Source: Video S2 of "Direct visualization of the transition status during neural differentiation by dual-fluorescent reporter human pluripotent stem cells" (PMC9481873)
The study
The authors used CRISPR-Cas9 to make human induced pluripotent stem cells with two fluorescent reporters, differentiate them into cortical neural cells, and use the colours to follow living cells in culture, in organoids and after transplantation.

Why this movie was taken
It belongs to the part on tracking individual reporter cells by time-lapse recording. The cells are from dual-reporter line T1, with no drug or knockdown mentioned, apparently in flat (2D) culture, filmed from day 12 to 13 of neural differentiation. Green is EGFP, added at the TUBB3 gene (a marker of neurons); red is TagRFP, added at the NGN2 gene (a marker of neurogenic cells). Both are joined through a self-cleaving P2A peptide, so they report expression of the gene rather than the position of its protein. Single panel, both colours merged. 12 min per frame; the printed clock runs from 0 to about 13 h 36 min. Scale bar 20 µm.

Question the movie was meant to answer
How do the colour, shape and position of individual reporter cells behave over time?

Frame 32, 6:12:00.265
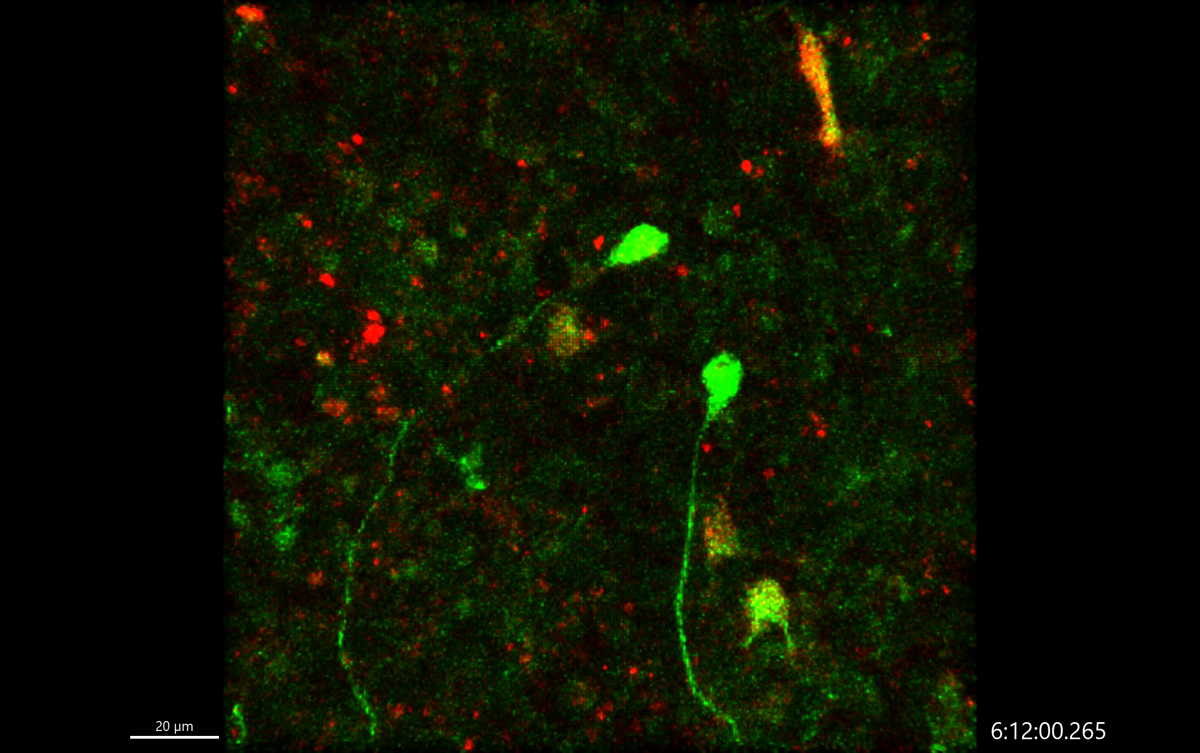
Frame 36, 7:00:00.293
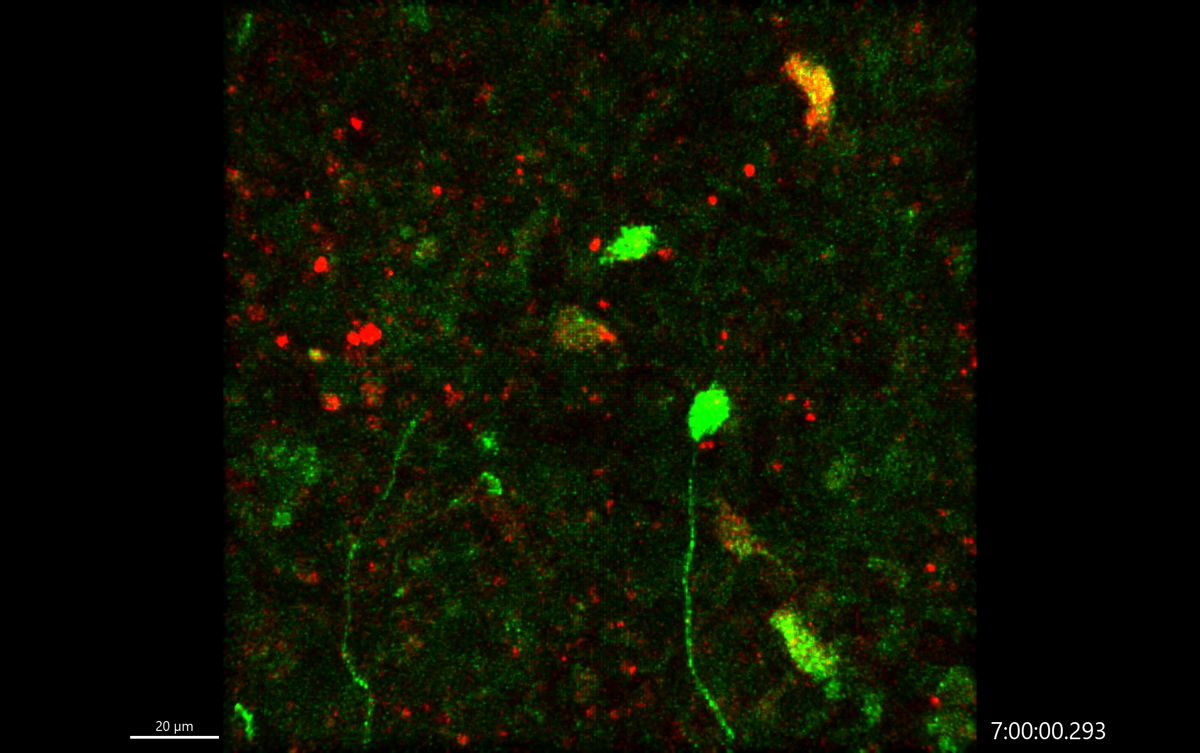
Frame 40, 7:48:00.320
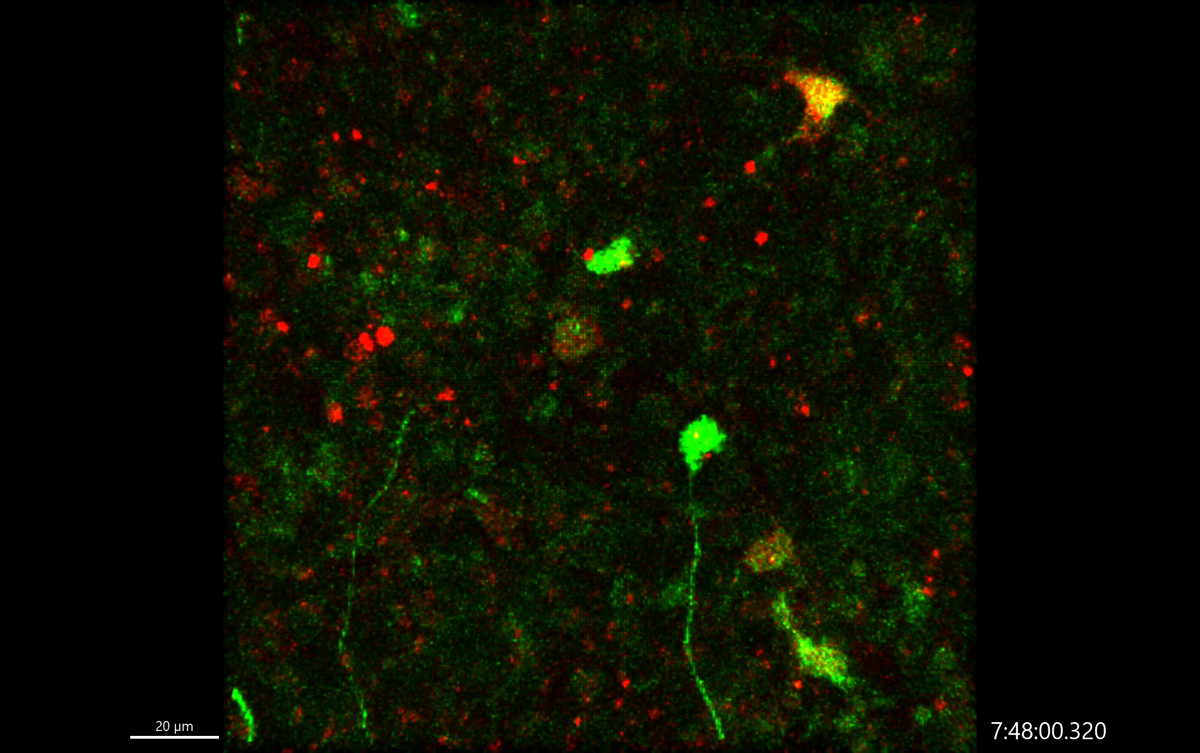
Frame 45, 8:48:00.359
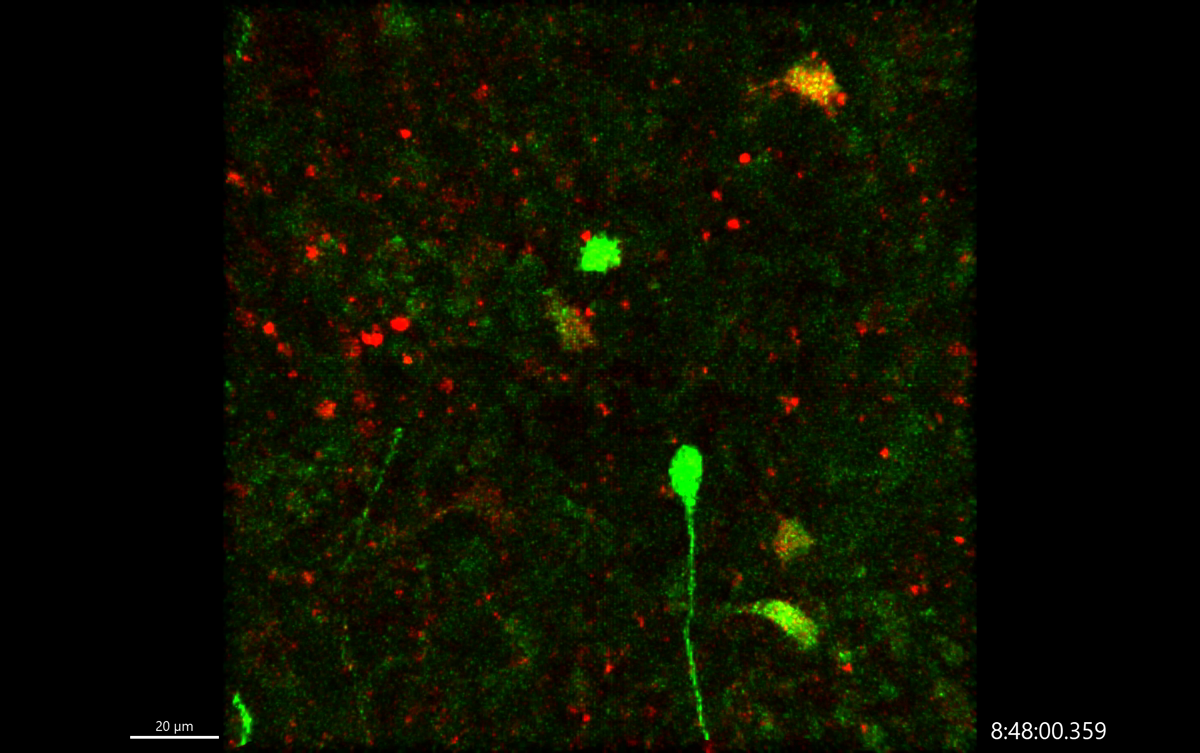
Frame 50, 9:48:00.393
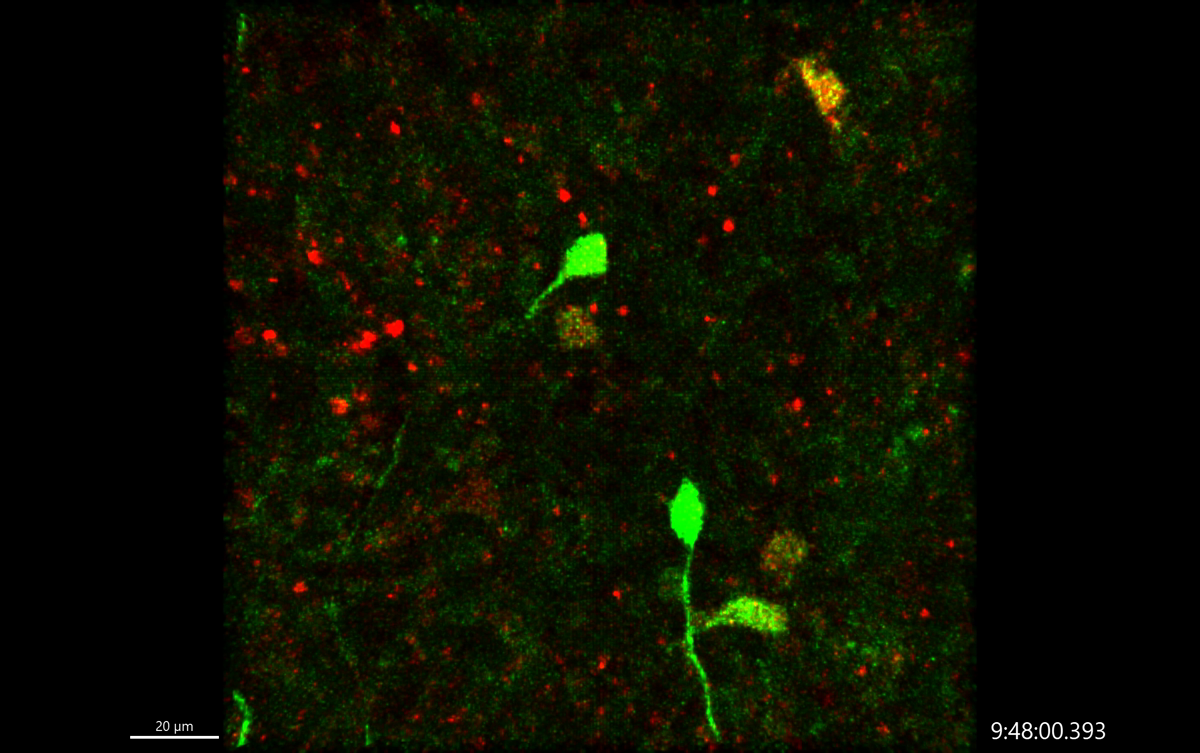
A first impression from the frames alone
A trailing process becomes the leading process, and the cell reverses toward a neuron's neurite. Seen: the cell advances one way by 7:00 and leaves a rear process about 12 µm long by 7:48. It then withdraws its old front, flows back along the former rear, and by 9:12 sends a thin process to the first neuron's neurite. Known: migrating neurons and multipolar cells can re-select a leading process. Inference: the neurite may offer an adhesive or attractive cue strong enough to override existing polarity, or the rear was already the microtubule-organised end. The reversal comes before visible contact, so a cue acting at a distance is possible but untested.

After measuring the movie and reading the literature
Young neuron backs up and touches a neurite
A young human neural cell moved one way, turned its back end into its new front, retraced its path and then touched a neighbouring neuron's long fibre; because this cell and one other also turned round where no green fibre could be seen close by, the fibre is not needed to explain the turn, though one movie cannot rule it out.

What cannot be tested comes first: there is no centrosome label, depth view or perturbation, and this is one event in one cell. The cause of the turn is open.

The event itself is real. A young cell expressing both reporters, beside a green neuron's long neurite, moved 18 µm down and right between f31 and f38, then came back 19-21 µm by f50, depending on drift correction. The turn falls at 7:24-7:36. A process stood out behind the body (f39-41), the old front withdrew (f42-44), the body stretched along the old rear, and a thinner extension bent from its end towards the neurite. Contact in projection begins at 9:12 at three of four thresholds and at 9:24 at the strictest.

The old rear did not point at the neurite. From f40 to f44 the cell headed 73° away from the neurite direction and 21° from its companion. The first step back and the last leg, however, were within 18° and 12° of the neurite, which favours a cue.

As a check on that idea I counted reversals in the five cells that could be tracked. With 1-h windows and debris-spot drift correction, the three red-positive cells made seven (front 2, companion 1, upper-right 4) and the two green-only neurons none. The front cell's other reversal began about 15 µm from the neurite and did not lead to it, so 1 of its 2 reversals ended there. The upper-right cell grew a process from its rear at f18-24 and moved along it. With its own body masked, three of its four turns were at least 12.7 µm from any detectable elongated green structure at all settings; the fourth failed only at the loosest setting. Against this, an unmasked test gave 2-5 µm, the companion's turn may have been near a green structure, one upper-right event vanishes under another drift estimate, and faint neurites would be missed. The sample leans against the neurite as a necessary trigger; it does not refute late guidance or adhesion.

The paper reports less straight tracks for red than green cells but, in what I read, no process switching or contact. Its Figure 4A overview crops out most of this cell's path, while later panels include it. The nearest paper opened describes the same sequence in mouse interneurons. The other movie cannot test the point.

My reading is an ordinary change of polarity in a multipolar young neuron followed by neurite contact: a new example of a known behaviour. Counting reversals by distance from neurites across many fields would settle the rest.

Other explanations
1. Cue from the neurite acting at a distance starts the reversal: about 15%. For: f38-40 heading 18° from the neurite, last leg 12°. Against: f40-44 heading is 73° from it; f27-28 reversal did not lead to it; an earlier near approach was abandoned.
2. The neurite steers or holds the cell only late (f44 on): about 35% as an addition to the best reading, not exclusive of it. For: bent thin process, final heading, cell stays beside it to the end. Untested.
3. Obstacle or repulsion at the old front: about 10%. For: green speckled objects at the old front f35-37. No defined contact event.
4. Move towards the companion cell: about 7%. For: f40-44 heading 21° from it. Against: f44-49 heading 69° from it.
5. Two overlapping cells, drift or threshold artefact: under 3%. One continuous object; drift between f38 and f50 about 1.8 µm against 19-21 µm of travel.
6. Rear already the microtubule-organised end: cannot be tested here.

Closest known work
Nearest: PMC10695954 (opened). In mouse cortical interneurons a new leading process forms from the soma/swelling, the former one retracts, and polarity reverses. Same sequence; differs in species, cell type, and having centrosome data. PMC4231986 (opened; abstract): multipolar neurons extend and retract processes and move erratically; mouse, review, no neurite contact of this kind in the passages read. PMC7118143 (opened): human iPSC-derived dopaminergic neurons; RELN-deleted ones occasionally move in the opposite direction; no process switching in the passages read. PMC2951355 (opened): human progenitor time-lapse with multipolar cells, about division. PMC4245908 (not opened, abstract): axophilic GnRH neuron migration. Namba 2014, pioneering axons and neuronal polarization: reference title only, a lead. What is left as new: one example of a rear-to-front switch followed by neurite contact in a human NGN2/TUBB3 reporter cell.

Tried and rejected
Narrowed from my first draft: I had said the upper-right cell turned about 18 µm from the nearest bright green structure. That test used one bright threshold. A looser test without masking gave 2-5 µm in 3 of 4 events; masking the cell's own body gave larger distances, with one exception at the loosest setting. The claim now covers detectable green structures only.
Whole-field phase correlation gave implausible jumps over long gaps, and the phase-based debris drift disagreed with spot matching (about 21 against 10 px between f1 and f36); spot matching is preferred, and event counts under all three treatments are given: upper-right cell 4, 4 and 3; front cell 2, 2 and 3; companion 1, 1 and 1; green cells 0.
The reversal count depends on window: with 1.4-h windows (no drift correction) there are more flags in the front cell (f10-13, 27-29, 37-41, 60-62) and companion (f10, 27, 46-47, 58). After f49 the front cell's mask can include neurite pixels. The dim mid-field cell could not be tracked, so it is not counted. Early neurite traces (before about f12) are faint and less certain, so the f3-8 near approach is approximate. Intensity loading of processes was not used: merged, partly saturated display.

